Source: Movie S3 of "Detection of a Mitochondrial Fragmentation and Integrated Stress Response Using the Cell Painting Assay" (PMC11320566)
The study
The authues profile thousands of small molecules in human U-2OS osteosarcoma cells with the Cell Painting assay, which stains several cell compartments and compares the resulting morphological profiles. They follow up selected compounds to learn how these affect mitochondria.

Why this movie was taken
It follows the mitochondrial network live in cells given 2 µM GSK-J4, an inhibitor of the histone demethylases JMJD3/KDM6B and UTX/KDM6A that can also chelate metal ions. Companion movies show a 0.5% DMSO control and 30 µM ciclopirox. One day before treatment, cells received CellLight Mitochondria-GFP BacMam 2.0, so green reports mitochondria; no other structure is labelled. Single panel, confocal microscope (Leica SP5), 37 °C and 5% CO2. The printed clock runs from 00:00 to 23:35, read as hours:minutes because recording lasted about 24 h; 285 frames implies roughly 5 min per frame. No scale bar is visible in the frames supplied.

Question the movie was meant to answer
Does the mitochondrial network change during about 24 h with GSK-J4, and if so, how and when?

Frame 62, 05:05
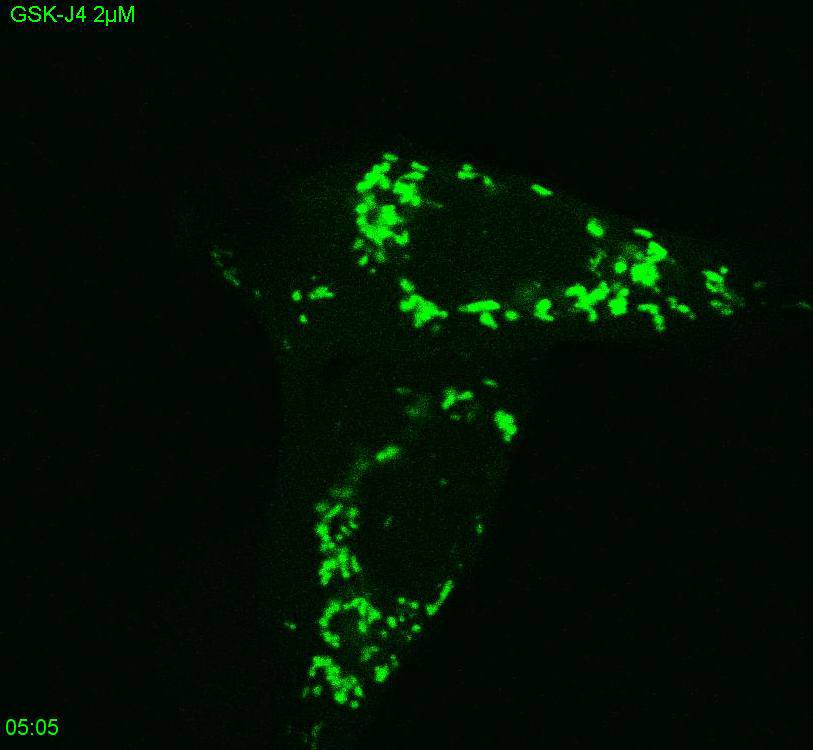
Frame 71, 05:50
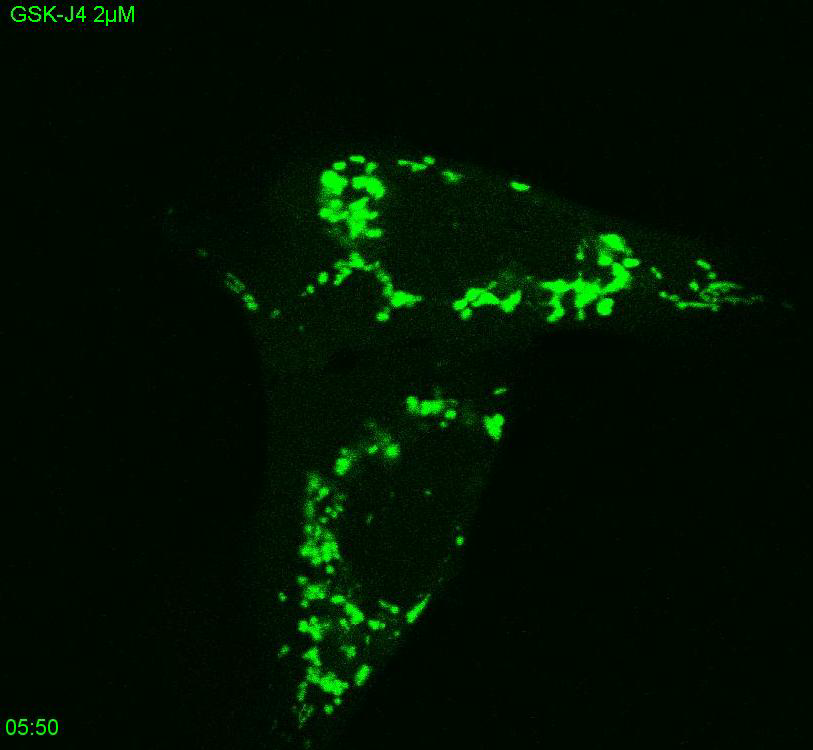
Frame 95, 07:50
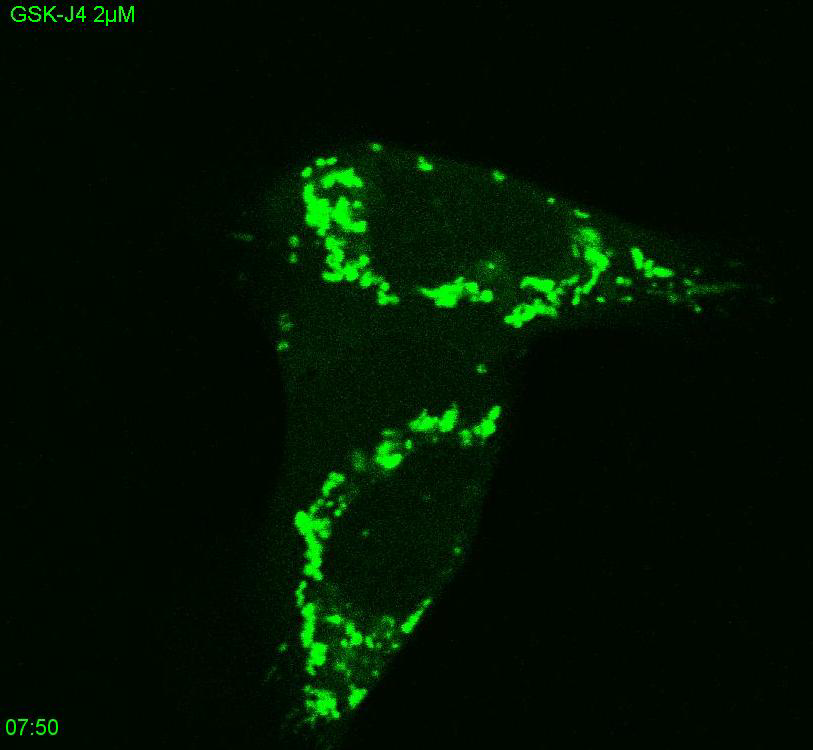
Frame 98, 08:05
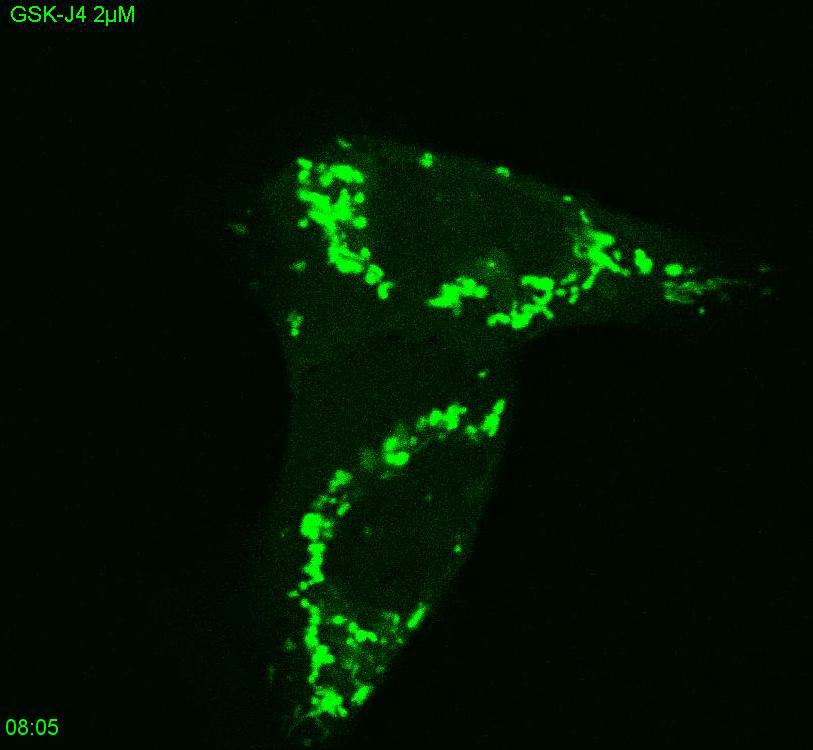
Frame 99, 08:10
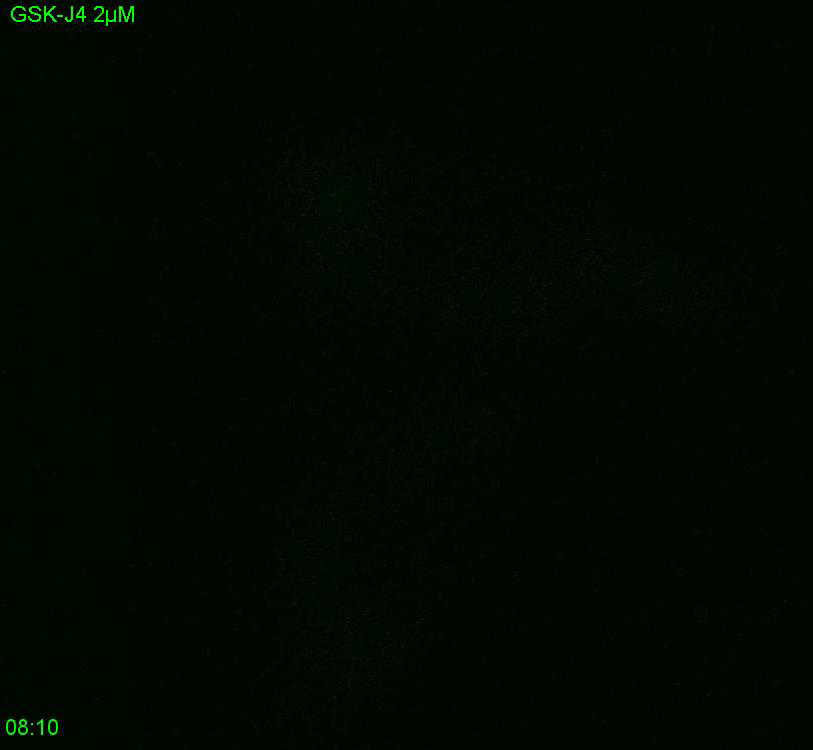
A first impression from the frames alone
Soluble reporter builds up for about ten hours before any sign of death. Seen: haze outside the mitochondria is barely detectable around 03:30 and plainly fills both cytoplasms and nuclei by 14:05. The earlier notes put the rise at about tenfold in both nuclei. The mitochondria also stay bright. Established: matrix import needs membrane potential and a working translocase, and BacMam expression can continue for a day or more. Inference: failing import is a strong candidate and would make the haze an early readout of declining mitochondria before collapse. Rising expression that saturates import, or slower clearance of unimported precursor, would look the same.

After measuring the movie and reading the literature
Mitochondrial green label spreads through drugged cells before collapse
In both of the two filmed cells given GSK-J4, a green protein meant to sit inside mitochondria also built up more than tenfold outside them over about ten hours before the cells collapsed; this was not seen in the untreated film, and the film cannot tell blocked entry into mitochondria from overproduction of the label.

First, what is missing: nothing here measures import, membrane potential in the filmed cells, or reporter synthesis, so the cause is open. There is one movie per condition.

The label is a GFP that should be carried into the mitochondrial matrix. In 2 of 2 GSK-J4 cells it also accumulates everywhere else. From 03:30 to about 14:00 the signal in the nuclei rises 12- and 14-fold while the background stays flat, close to exponentially, doubling about every 2.8 h. The haze is soluble: at collapse it falls about fivefold in the upper cell within 45 minutes, leaving granules behind.

Mitochondria are not simply leaking. They brighten as well, and total reporter rises about 3.3-fold from frame 43 (2.5-fold from frame 1, because mitochondria dimmed early). The outside share goes from 0.31 to 0.60, an upper bound because bright mitochondria are clipped.

In DMSO, 0 of 3 regions show a sustained rise; haze drifts down from 15 to 11. It did start higher than in GSK-J4, so some haze is ordinary for this reporter. In ciclopirox one of three cells rises clearly, about fourfold; one about twofold; the third only by its brightest haze, which blur could feed. None collapses. Drug-associated is therefore well supported for GSK-J4 in this movie and moderately for ciclopirox.

The first reader's wording needs correction: the rise begins before visible decline, but its second half overlaps with retraction, vacuoles and blebbing. Failing import is possible but not shown. Matrix GFP keeps rising, so import has not stopped; supply has outrun it. The paper's TMRE assay, normal at 24 h, argues against depolarization, though in other cells. That leaves impaired import without depolarization, or a drug-raised supply. Both have precedent: matrix EGFP outside polarized mitochondria after import-motor loss and DELE1 clipping by GSK-J4; and, on the other side, drugs boosting BacMam expression up to 12-fold in this cell line. A chelator, deferiprone, gave no import defect elsewhere.

The paper discusses fragmentation and stress response, not haze, in the passages read, yet Fig. 3B shows haze in a ciclopirox cell. Against generalising, Fig. 3C's GSK-J4 cell at 24 h is intact and nearly haze-free, and Fig. S5 shows no population death at 2 uM. These two cells may be atypical or light-stressed.

Verdict: a real change in both filmed cells, not discussed in the passages read, of a known kind, with cause undetermined.

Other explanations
1) Drug- or stress-boosted BacMam expression alone, overflowing normal import (about 30%). For: exponential growth of total signal; mitochondria also brighten; clipping hides further brightening; Top II inhibitors raise CMV-driven BacMam expression up to 12-fold in U-2OS (PMC4926464). Against: one clear ciclopirox cell without lasting mitochondrial brightening; late GSK-J4 plateau. Untested.
2) Slower clearance of unimported precursor (about 8%). Would look the same; untested.
3) Imaging light plus oxidative stress in two doomed cells, as sole cause (about 8%; may contribute). For: 488 nm every 5 min; paper's MitoSOX raised; both cells collapse within the same 5 min although 2 uM GSK-J4 leaves confluence, PI and caspase near control for 48 h (Fig. S5). Against: DMSO cells show no rise; ciclopirox cells rise without collapse. Zoom and light dose may differ between movies.
4) Loss of potential with import stopping altogether (about 2%). Against: mitochondria gain GFP; bulk TMRE normal. Never measured in these cells.
5) Release of stored matrix GFP (about 1%). Against: total and mitochondrial signals both rise over the interval.
6) Autofluorescence, compound fluorescence, focus, offset or rounding (about 1%). Against: haze differs between neighbouring ciclopirox cells in the same medium; offset flat; small area change; most haze lost at collapse.

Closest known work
Nearest: PMC9440083 (opened). Same: matrix EGFP outside mitochondria on import loss (HSPA9 or LONP1 depletion) with potential kept. Differs: genetic perturbation, HeLa. Left as new: only the hour-by-hour haze rise in 2 GSK-J4 cells and, less uniformly, ciclopirox cells.
PMC13223273 (opened): protein synthesis overwhelms import in mildly stressed mitochondria; MTS-COX8-YFP mislocalised in DELE1-depleted cells; deferiprone showed no import defect.
PMC7907191 (opened): GSK-J4 activates HRI and ATF4 and clips DELE1; no import reporter in the passages read.
PMC10981713 (opened): import stress, including non-depolarizing, drives DELE1-HRI; other drugs.
PMC4926464 (opened): Top II inhibitors boost BacMam-EGFP in U-2OS; supports the expression rival; different drugs and cytosolic cargo.
PMC13470865 (opened): GSK-J4 carries zinc into myeloma cells; no mitochondrial reporter in the passages read.
PMC8986780 (search abstract only): DELE1 tracks perturbed import.

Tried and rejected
Offset or gain drift: background flat at 8-9. Contraction concentrating a fixed pool: area change too small. Matrix leak: mitochondria do not dim after frame 43, though they did dim in the first 3 h. Duplicates: none. Linear filling: exponential fits better. A check returned no output and was rerun in lighter form as a check. Hand-placed DMSO nuclear spots were partly misplaced (78, 60 and 0 are not haze), so the region-wide measure of a check is the main control; it detects the ciclopirox rise, so its flat DMSO result is informative. Not run: a per-cell comparison using only unclipped mitochondria, left out for want of calls. Gain, zoom and light dose are not known to match between movies.

